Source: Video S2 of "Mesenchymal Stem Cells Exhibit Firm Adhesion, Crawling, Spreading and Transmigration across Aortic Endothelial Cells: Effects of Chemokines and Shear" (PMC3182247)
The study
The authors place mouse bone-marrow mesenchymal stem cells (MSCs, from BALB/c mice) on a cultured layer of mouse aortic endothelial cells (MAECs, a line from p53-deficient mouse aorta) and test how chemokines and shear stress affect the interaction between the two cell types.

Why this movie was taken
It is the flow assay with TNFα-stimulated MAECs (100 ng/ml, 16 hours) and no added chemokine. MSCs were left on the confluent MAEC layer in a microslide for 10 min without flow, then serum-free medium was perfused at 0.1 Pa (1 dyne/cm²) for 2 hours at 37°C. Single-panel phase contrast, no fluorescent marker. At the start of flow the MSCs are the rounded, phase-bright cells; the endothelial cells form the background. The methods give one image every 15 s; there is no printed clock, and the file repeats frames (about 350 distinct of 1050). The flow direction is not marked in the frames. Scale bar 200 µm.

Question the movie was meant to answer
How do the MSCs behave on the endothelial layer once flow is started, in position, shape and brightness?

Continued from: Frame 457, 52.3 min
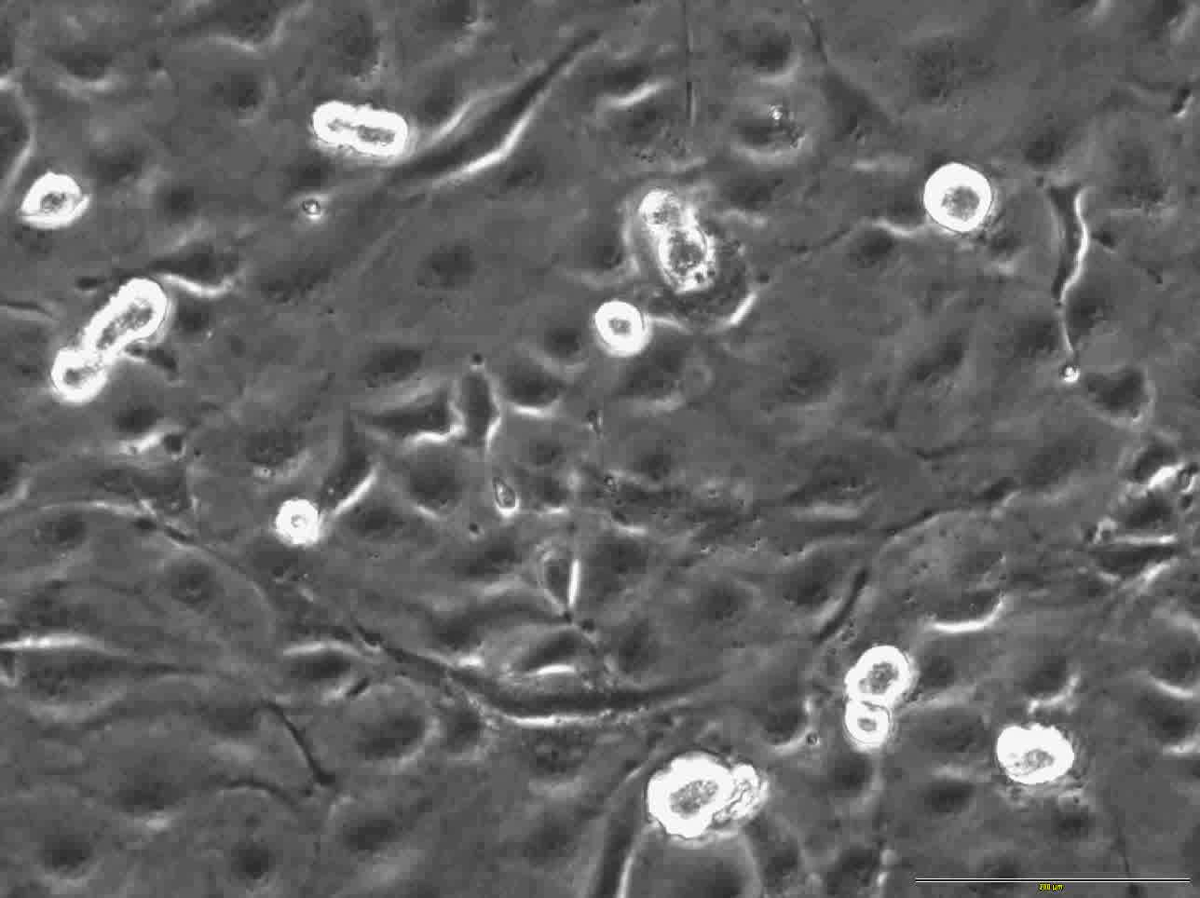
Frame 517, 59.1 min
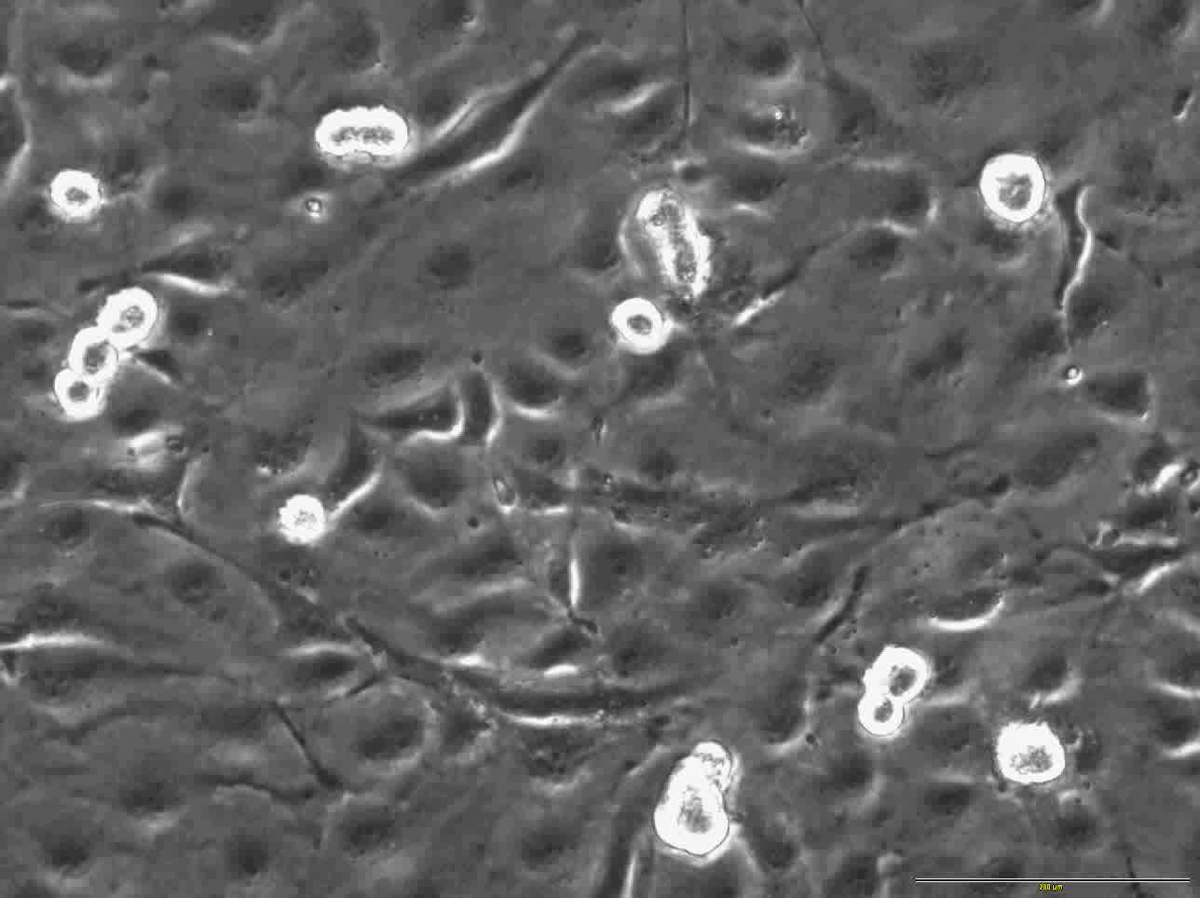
Anchorage now changes abruptly in some MSCs. The upper right MSC creeps about 12 µm until 58.0 min, when a bright point links its trailing side to an endothelial border, then jumps nearly 30 µm within about a minute as that link disappears and the border changes shape. Probably a rear attachment released, letting stored tension, traction or drag carry the cell forward until other contacts held it.

The elongated MSC in the left group pinches in the middle from about 56.8 min and becomes two rounded bodies by 58.0 min, making a chain of three. Cytokinesis is possible, but its long elongated history fits two compacted cells separating at least as well.

In the bottom clump the smaller member keeps swinging around its partner. The far-left MSC loses its leading point and rounds while advancing about 15 µm, so that protrusion was transient and was not needed for movement. The upper central pair's dark fringe narrows or fades, so spreading there may be retracting, or the fringe thinning. No tall MSC is lost.

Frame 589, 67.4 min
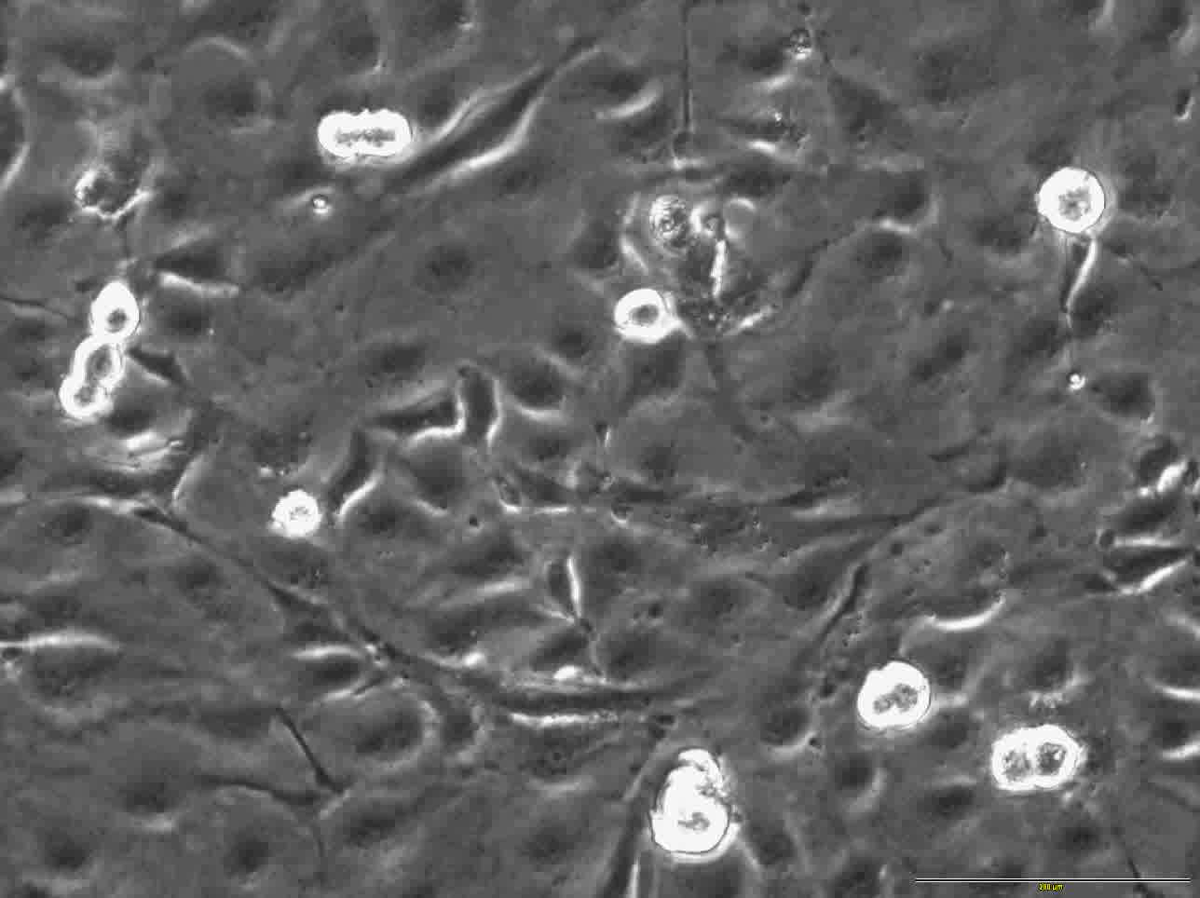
Spreading now takes hold in a further MSC and advances sharply in the upper central pair. The far-left MSC is still tall at 60.5 min, has lost part of its halo by 61.9 min and is a low, ragged cell by 63.3 min, with only a small bright remnant. Rounding up at 59 min therefore did not mean it had stopped engaging the layer. The upper central pair drops most of its halo between 61.9 and 63.3 min, leaving a granular body, a narrow raised ridge and a broad dark fringe. Its earlier fringe thinning was thus not lasting retraction. Actin protrusion and new adhesions probably drive both collapses; lysis is less likely for the pair, but harder to exclude for the far-left cell.

The upper right MSC stays tall and travels about 40 µm, fastest at first, reaching the endothelial ridge, so its weak contacts keep turning over. The lower right pair, compacted into a single round outline since about 52 min, stretches out and shows its cleft again; this is the same two cells parting, so division need not be invoked. The neighbouring pair, in turn, compacts into one oval with two dark centres.

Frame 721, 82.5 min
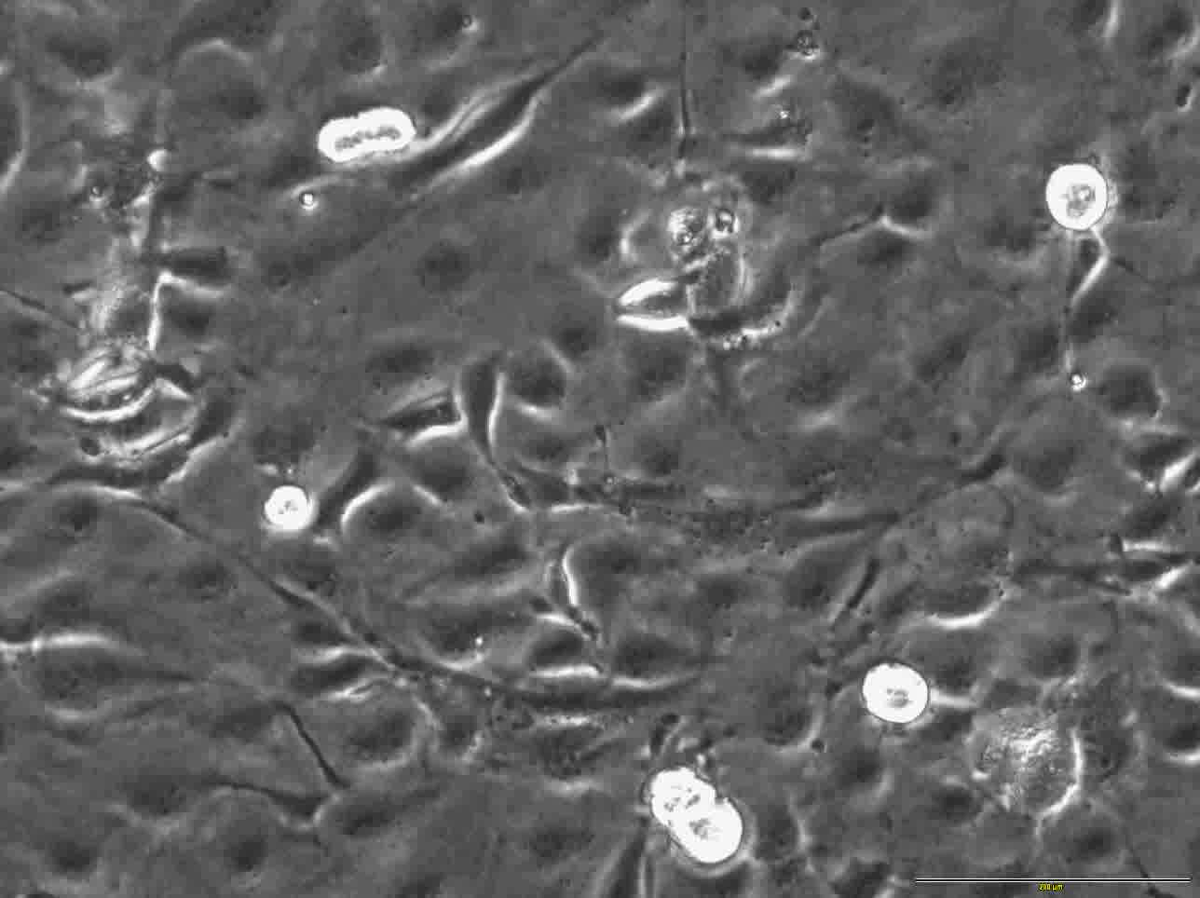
Spreading now becomes common among the MSCs, with neighbours often flattening in turn. In the left chain of three, the lower two lose their even halos from about 75 min and become lens-shaped. The upper MSC begins thinning around 77.5 min and is a faint granular patch by 82.5 min. In the lower right pair, one partner flattens by 75 min and the other by 82.5 min, leaving a granular sheet some 85 µm across. Granules persisting in place argue against detachment or lysis. Actin protrusion and maturing adhesions probably drive this, perhaps helped by signals or pulling between partners.

The central MSC becomes a pointed lens beside the already flattened pair. It could be wedging between endothelial cells, but phase contrast cannot show depth.

The neighbouring compacted pair shrinks from an oval with two dark centres to one small round body, about a third less in outline area, between 75 and 82.5 min. One cell riding up on the other is likeliest; fusion or engulfment cannot be excluded. The upper right MSC advances about 10 µm more by 75 min, then slips back almost as far, so it is not yet firmly held beside its ridge. In the bottom clump the smaller member fills out beside its partner. None of the remaining tall MSCs is lost.

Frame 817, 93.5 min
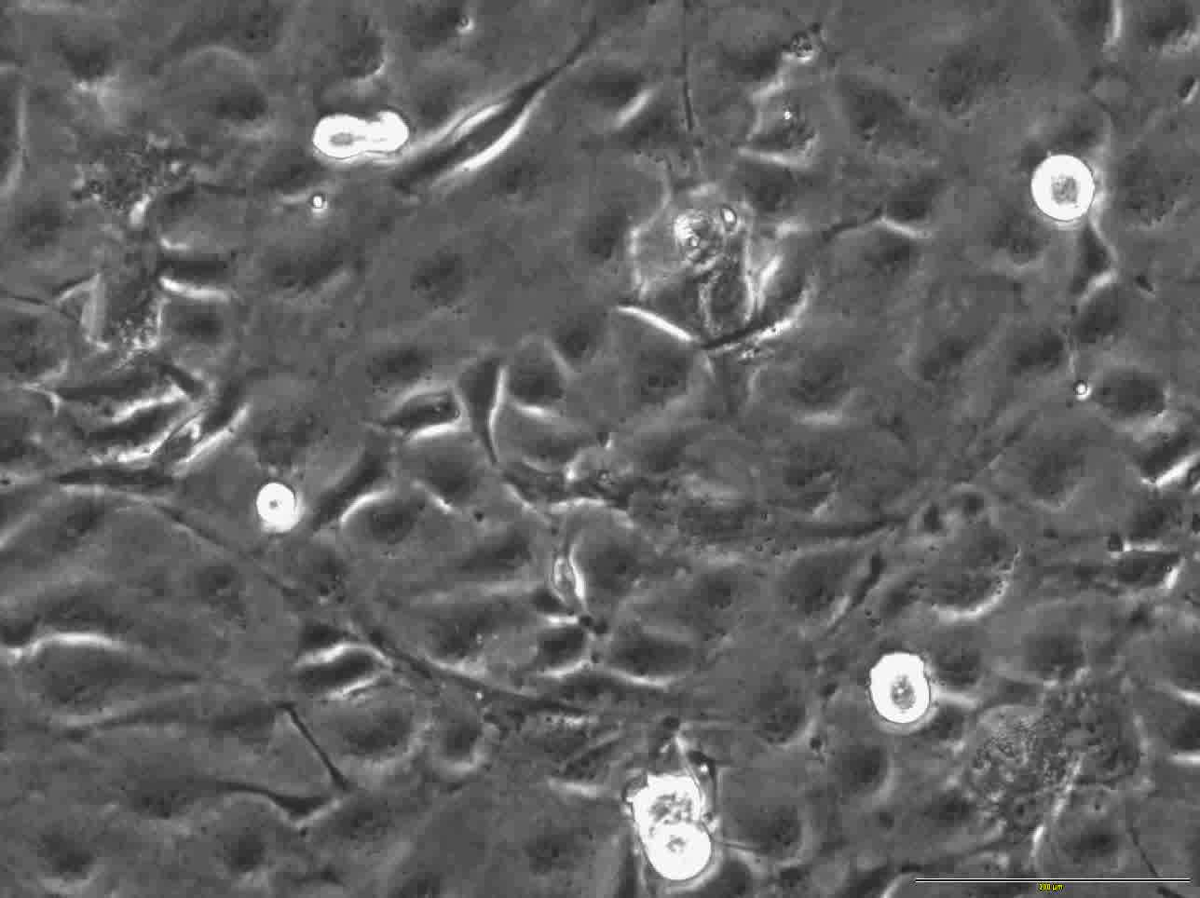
Spreading continues mainly in MSCs that had already begun it, and several are becoming as low as the endothelium. The central MSC's pointed lens thins from about 90 min and is reduced to one bright line along a border by 91.7 min; flattening or slipping between endothelial cells would both fit. In the left chain, the lower MSCs thin into streaks hard to tell from endothelial borders. The lower right pair's sheet loses its halo and broadens, while its granules persist, again arguing against lysis. Probably, actin protrusion and new adhesions keep drawing volume into these cells' bases.

Most of the remaining tall MSCs now creep backward, against the direction they shared during the first hour: the upper right, upper-left and small left ones by about 10 µm each, and the bottom clump by some 17 µm. A steady drag cannot pull them both ways, so traction on the layer or elastic recoil of their contacts probably moves them, unless the flow itself weakened. In the bottom clump the lower cell swings while its partner turns angular, perhaps starting to spread. The lower right MSC stretches, then shortens again, so that extension was not stabilised. The elongated upper-left MSC narrows to a waist and briefly pivots; division or two joined cells both remain possible.

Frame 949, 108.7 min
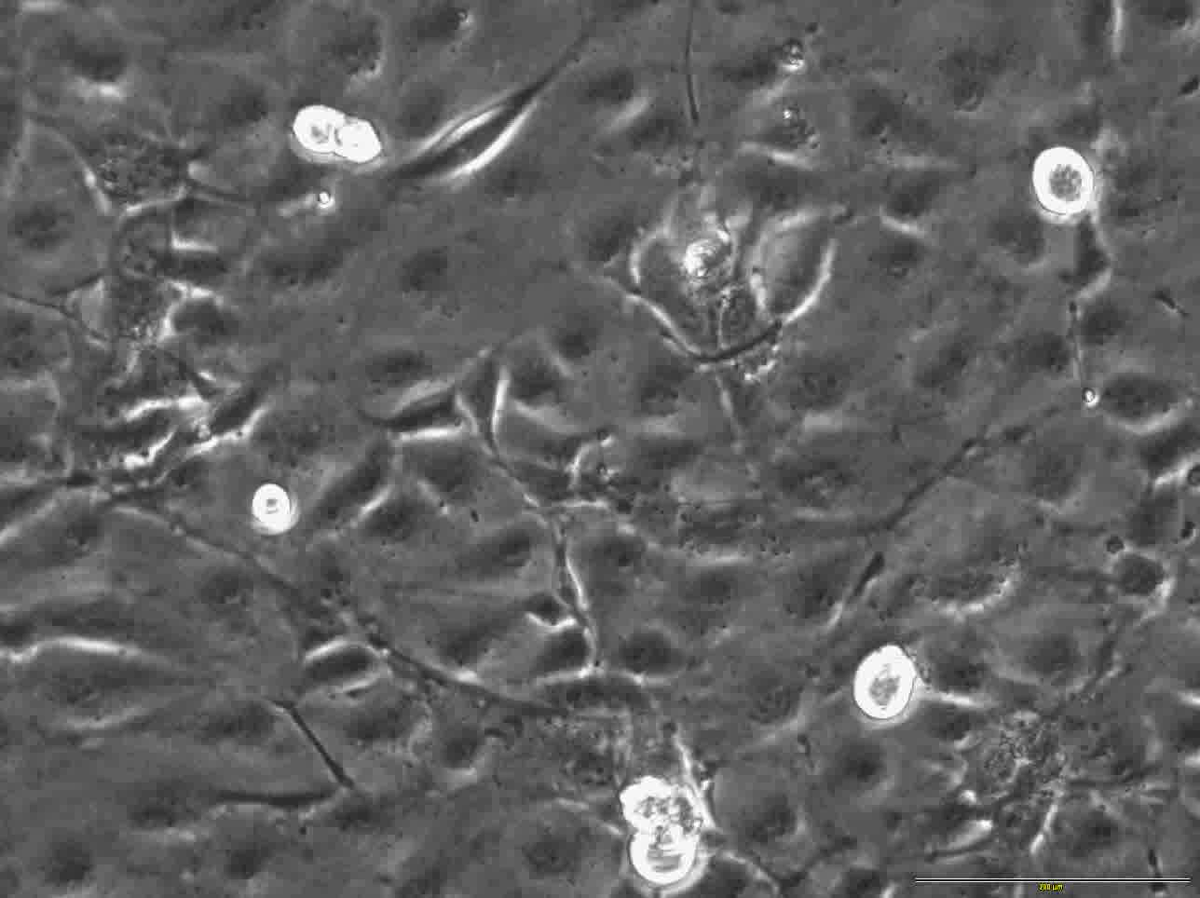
The MSCs that have already flattened are now changing shape within the layer, from broad sheets to branched cells. The far-left MSC and the lower right pair gather their granules into smaller areas and extend dark, narrow arms between endothelial outlines. The upper central pair also sinks, while a dark process lengthens below it from about 98.6 min and an endothelial cell alongside gains a rounded, raised border by 103.6 min. Probably, protrusion along junctions combines with contraction; endothelial retraction could also open these paths. Both fit integration into the monolayer, but phase contrast cannot show depth. The central MSC's lens thins to a continuous seam.

The upper-left MSC's waist fills by 98.6 min, then narrows again by 101.1 min before one lobe swings beneath the other. That reversal favours two joined cells over progressive cytokinesis.

The tall MSCs stay attached and none resumes the drift of the first hour: the lower right one and the bottom clump each move about 10 µm, and the upper-left one somewhat more, back against it, while the upper right and small left ones barely move. The bottom clump grows more ragged, perhaps beginning to spread.

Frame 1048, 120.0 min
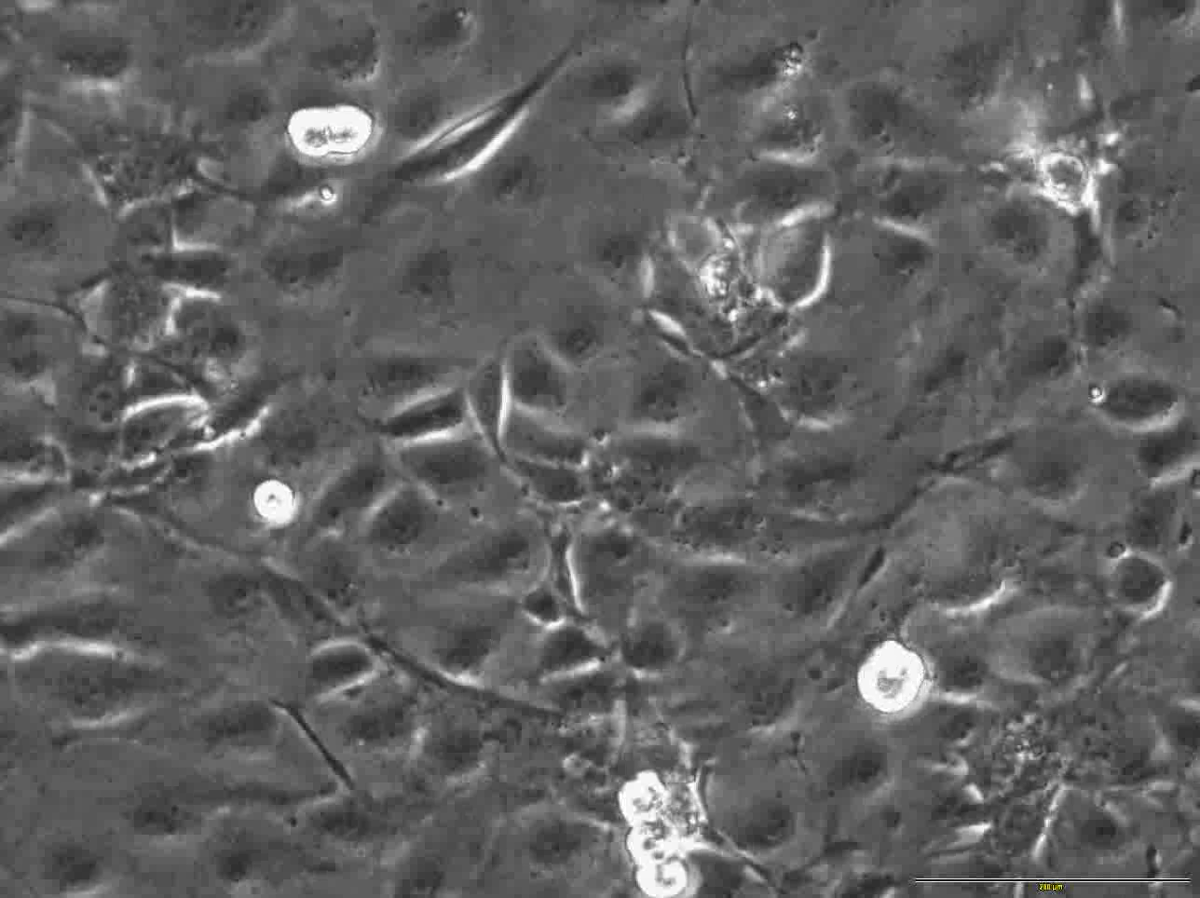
The upper right MSC, among the last to stay tall, now spreads. It is still round at 112.4 min, angular by 114.4 min, and sends out a ragged fringe and fine processes by 116.2 min; its halo then shrinks until only a small bright body remains at 120 min. Edge before body again suggests actin protrusion and new adhesions, after nearly two hours of weak, shifting contacts.

Below the upper central pair, the dark process broadens into a wedge between endothelial outlines, supporting protrusion or endothelial retraction. The bottom clump breaks into smaller knobs beside a granular patch, so partial spreading and blebbing both fit. The upper-left cell's lobes realign but do not separate. The lower right MSC rounds up after showing a brief knob, and the small left one barely changes.

Over two hours, the clear losses came early; most later MSCs flattened at different times. Close association with the endothelium is evident, but crossing it is not established.

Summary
MSCs settle on a TNFα-stimulated endothelial layer and must hold on against shear before they can spread. At first they stand tall and phase-bright, exposed to drag, and their anchorage is uneven. One large MSC swings at about 4 min, and two lone MSCs disappear by 6.0 and 13.6 min, probably detached. Others shift, pivot or creep, mostly in one direction for the first hour; after about 75 min the remaining tall ones drift partly back the other way. Drag is therefore probably combined with, and sometimes outweighed by, the cells' own traction or contraction. The first MSC to flatten carries a thin granular skirt from its early minutes, pushes out a low fringe at 22-23 min, then sinks and loses its halo. Others follow at different times: the upper central pair in stages, with a sharp drop at 62-63 min, several neighbours at 75-82 min, and the upper right cell at 114-120 min. Actin protrusion and new adhesions probably drive this, and integrin-VCAM-1 binding may contribute, but no molecule is visible. Flattened MSCs later become granular or branched among endothelial outlines. At 120 min a few remain tall.

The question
The movie answers this clearly for position, shape and brightness. Most MSCs stay on the layer under flow, without added chemokine. While tall they creep tens of micrometres, and the clear losses fall within the first 14 min. The 0.0 and 9.6 min frames show round, bright cells; 25.8 min shows the first flattened one; 59.1 min shows a mixture; at 120.0 min roughly ten have spread, dimmed and partly blended into the endothelium, while four bright bodies or groups remain. It answers only partly whether MSCs integrate, and does not establish crossing, because phase contrast cannot show depth. Uveal melanoma cells flatten in a similar way by inserting between endothelial cells, helped by VCAM [PMC4266671], so insertion is plausible here. Without unstimulated or no-flow controls here, neither TNFα nor shear can be credited. Times assume the file spans 2 hours; about 350 images at 15 s would last only some 87 min, which would shorten every delay and raise every speed in proportion.

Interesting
1. MSCs spread after very different delays (about 22 to 114 min), yet the main loss of height often takes only minutes. Adhesion may have to pass a threshold, or the endothelium may differ locally. The timing is clear, the cause a guess. Image labelled actin and paxillin live, with VCAM-1 mapped beneath each cell and α4 integrin blocked.

2. The tall MSCs' shared creep reverses: they travel one way for about an hour, then several go back by some 15-30 µm after 75 min, and the left pair turns one way and then the other. The reversal is clear relative to the layer; whether traction, elastic recoil or a change of flow causes it is a guess. Record the flow rate alongside, track beads in the stream, and repeat with flow stopped, reversed or with myosin inhibited.

3. Near spread MSCs, dark arms and wedges open between endothelial outlines, and borders become raised (98-120 min). MSCs may be inserting at junctions, or endothelial cells retracting. The change is moderately certain, its mechanism is not. Label MSCs and VE-cadherin separately, and use confocal sections to resolve depth.

